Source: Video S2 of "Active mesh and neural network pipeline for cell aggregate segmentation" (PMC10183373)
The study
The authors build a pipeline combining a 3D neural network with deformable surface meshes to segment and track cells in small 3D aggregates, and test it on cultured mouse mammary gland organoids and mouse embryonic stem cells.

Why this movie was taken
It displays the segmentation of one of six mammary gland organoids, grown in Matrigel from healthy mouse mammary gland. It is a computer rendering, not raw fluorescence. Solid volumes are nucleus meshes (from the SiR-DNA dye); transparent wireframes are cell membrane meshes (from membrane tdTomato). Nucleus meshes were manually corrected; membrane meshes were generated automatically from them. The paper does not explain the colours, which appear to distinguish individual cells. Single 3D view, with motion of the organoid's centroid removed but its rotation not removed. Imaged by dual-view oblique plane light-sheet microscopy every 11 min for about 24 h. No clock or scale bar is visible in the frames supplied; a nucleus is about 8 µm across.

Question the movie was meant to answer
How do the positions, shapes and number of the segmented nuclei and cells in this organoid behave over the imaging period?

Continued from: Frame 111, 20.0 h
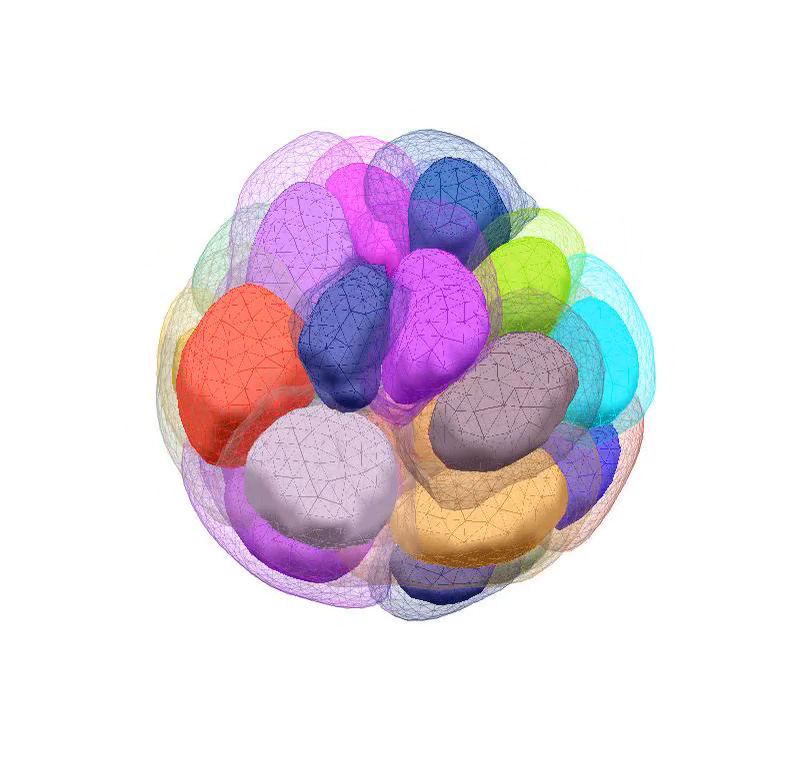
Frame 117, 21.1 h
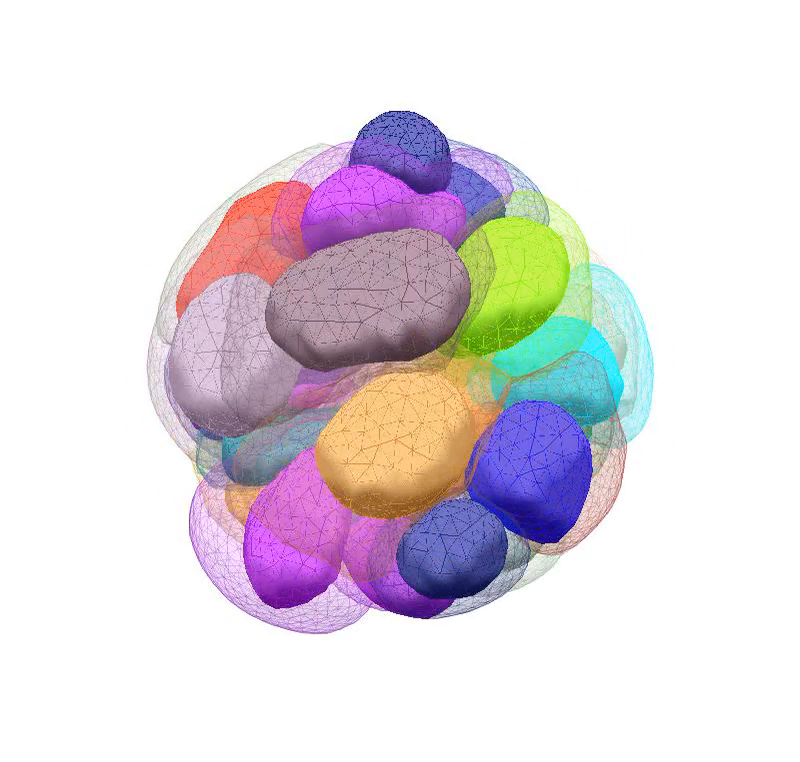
The organoid is changing direction again: its near-flank and mid-face cells now roll from the lower pole toward the upper, fastest after 20.5 h. The large cell on the far side of mid-face swings across and up, the lower cell beneath it rises into mid-face, and lower-pole cells follow. Some far-flank cells barely travel, so they lie near the new axis or their neighbours slide past them.

The small tapered nucleus gives the clearest sign of squeezing so far. It thins at 20.2 h, hooks around at 20.4 h with its tip in the hollow of the wedging neighbour's nucleus, then looks rounded by 20.5 h as it moves toward the upper pole. Probably actomyosin-driven intercalation bends both compliant nuclei. By 21.1 h a small round nucleus, apparently the same one, protrudes there without a clear enclosing membrane; missing membrane segmentation or early extrusion could explain that.

The large climbing nucleus looks longer, through stretch or a side-on view, but stays single; I see no division.

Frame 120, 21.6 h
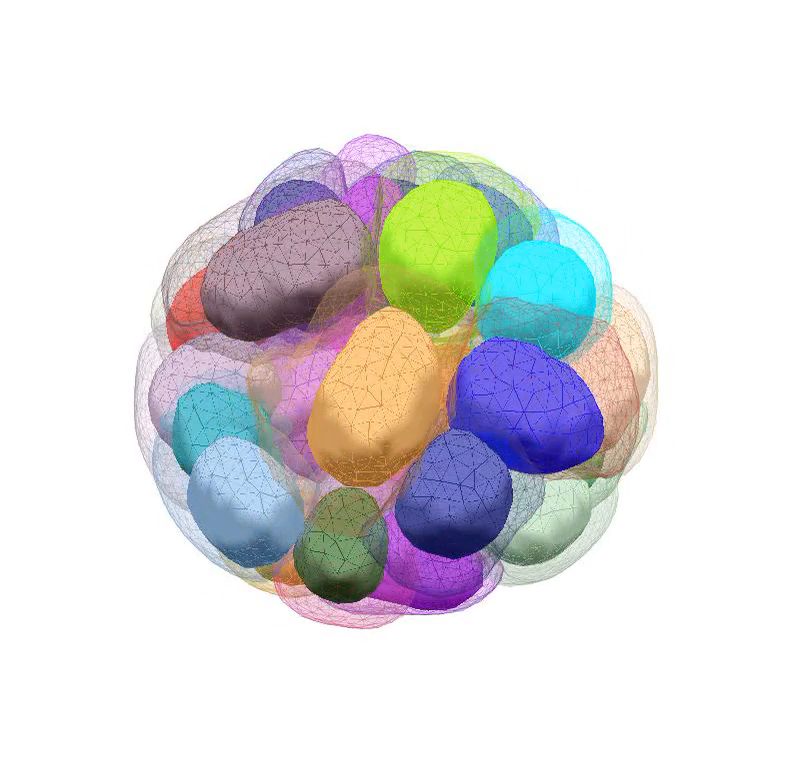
The organoid now divides another cell, low on the near flank. At 21.1 h this cell bulges outward in a large, rounded membrane around one long, narrow nucleus, a shape that fits mitotic rounding with a metaphase plate seen edge-on. By 21.3 h both are gone, and two smaller, newly labelled nuclei lie side by side, one on each side of the place the long nucleus held. Both look larger by 21.6 h, as expected when daughter chromatin decondenses and nuclei re-expand after mitosis. The 11-min sampling misses anaphase itself, but the paired replacement makes a simple track change unlikely.

The upward roll gains a swirl: far-flank cells rise, the large climbing cell shifts toward the near flank, and near-flank cells descend. The mid-face nucleus becomes a narrow, upright ovoid, probably through squeezing between neighbours plus tilt.

The protruding upper nucleus has sunk to a small cap by 21.5 h; a similar one lies inside a membrane at 21.6 h, making extrusion less likely.

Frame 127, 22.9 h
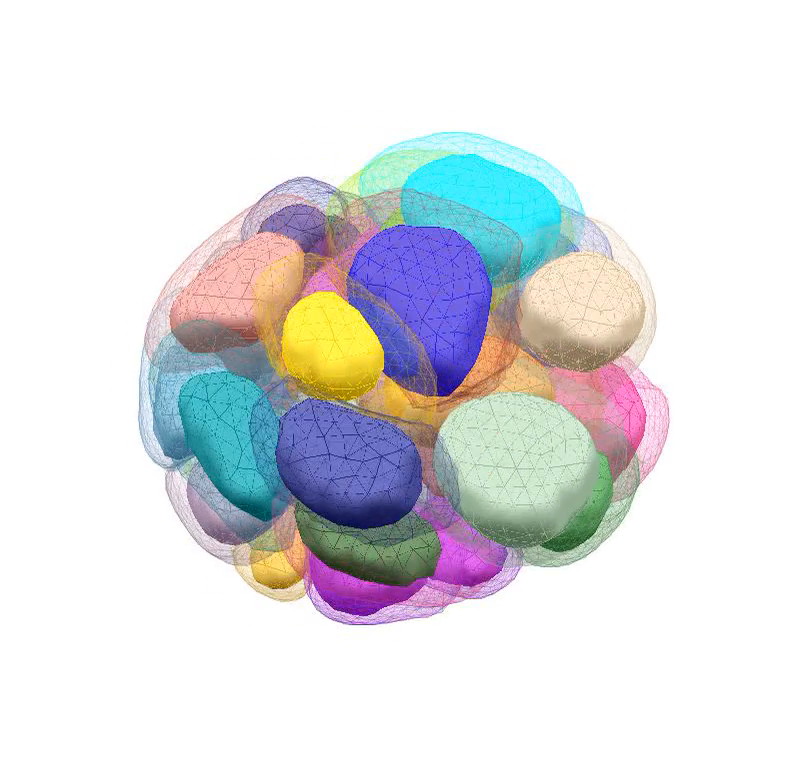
The organoid now divides its mid-face cell in full view. The nucleus gains a waist at 21.8 h and narrows to a bar by 22.0 h, as expected of chromosomes on a metaphase plate. By 22.2 h two smaller, newly labelled nuclei replace it, one on each side of the bar's former position and separated at right angles to its length, which matches anaphase along a spindle. Its narrowing at 21.6 h may therefore have been early mitosis rather than squeezing.

The sisters separate as one travels toward the near flank's shoulder and lengthens. The other stays nearer mid-face and enlarges until 22.7 h, probably through chromatin decondensation, before looking smaller at 22.9 h, perhaps from tilt.

The two daughters from 21.3 h persist as distinct nuclei, supporting that earlier division. Meanwhile, far-flank and lower cells sweep across the face, so turning continues through cytokinesis without obvious loss of cohesion.

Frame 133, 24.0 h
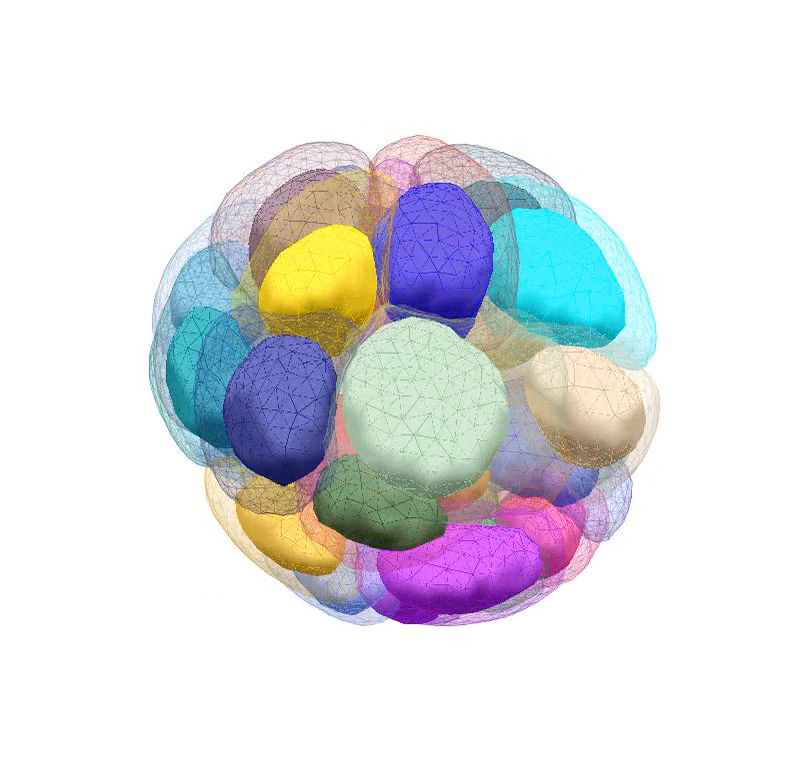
The organoid ends the movie still shearing as it turns. The large pale nucleus's cell moves up and inward to mid-face while the two cells on the flank beside it descend, so these neighbours slide past one another, probably through actomyosin-driven crawling and E-cadherin remodelling. Its arrival closes the space over deeper nuclei by 23.5 h, another transient separation rather than a lumen. Beside it, a neighbour's nucleus turns from crosswise to upright between 23.3 and 23.5 h, then narrows, as crowding or tumbling would produce.

The mid-face sister from 22.2 h persists and looks larger by 24.0 h, consistent with post-mitotic re-expansion. At the shoulder behind it, the other sister is replaced in view at 23.6 h by a differently labelled nucleus, resembling a cell that lay there before; I cannot identify paired daughters, so a cell rotating into view is likelier than division.

Over the day, the organoid has kept turning with changing axes and loose coupling, while dividing cells early and again late, and no stable lumen has formed. Its rounder final outline could reflect compaction or orientation.

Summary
This mammary organoid behaves as a cohesive but fluid epithelium that turns, rearranges, divides and grows. In other mammary acini, actomyosin-driven crawling on matrix powers rotation while E-cadherin couples the cells; neither is imaged here, so that mechanism is inferred.

The cells turned together from the first hours, with the apparent axis shifting repeatedly: a swirl by 13.1 h, an apparent reversal at 14.2–15.3 h, then a roll by 18.2 h that changed direction again by 21.1 h. Coupling stayed loose. Cells swapped neighbours at 6.0–6.5 h and slid past one another throughout, while nuclei bent and recovered, most clearly at 20.2–20.5 h.

Gaps opened and closed (10.0, 17.8, 23.5 h) without a stable lumen. The clearest divisions came at 4.9–5.1 and 22.0–22.2 h, with strong cases at 19.1 and 21.3 h and partly hidden ones at 4.5 and 7.6 h. The outline widened by about 30% in both visible directions, fairly steadily, so the divisions came with net growth.

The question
The movie answers this partly. Positions are clearest: nuclei circulate with the turning organoid and also change neighbours (5.8–6.5, 10.0–12.0, 14.2–16.0 h). Shapes change reversibly between ovoid, bent and tapered (12.4–13.8, 16.0–16.7, 20.2–20.5 h), although tilt and segmentation errors contribute.

Number rises. I count roughly a dozen nuclei at 0 h and nearly twenty at 24.0 h in this view, and six cells are replaced by pairs. The rotation-corrected rendering of the same organoid (Video S8) adds likely divisions at 4.4, 9.5, 20.9 and 22.9 h. The outline's area grows by two thirds; assuming fixed magnification and a near-spherical shape, volume about doubles. Each view hides nuclei, so exact counts, lineages and true volumes need the 3D meshes.

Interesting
1. The rotation axis wanders and apparently reverses. In a model of confined epithelial sheets, synchronous divisions can reverse coherent rotation (PMC4686989), but here I found no division near the 14.2–15.3 h reversal, so cell exchange or repolarised crawling may matter more. I am fairly confident of the axis changes and reversal of the visible swirl, less of cause. Fit rigid rotation to the 3D nuclear tracks, then compare axis changes with and without division blockade.

2. Nuclei bend against neighbours and round up again within tens of minutes. This suggests compliant nuclei that help cells squeeze past. Confidence is moderate because overlap and mesh fitting distort outlines. Check raw SiR-DNA volumes, then alter lamin A/C or inhibit myosin and measure exchange rates.

3. Divisions cluster at 4.4–9.5 and 19.1–22.9 h, with none found between in either view. A cell labelled like a daughter from 5.1 h appears to divide again at 20.9 h in Video S8, about 16 h later, so the cells may be partly synchronous. Confidence is low: hidden divisions are missed and labels may repeat. Read the full lineage from the 3D tracks, and compare it with a cell-cycle reporter across the other organoids.

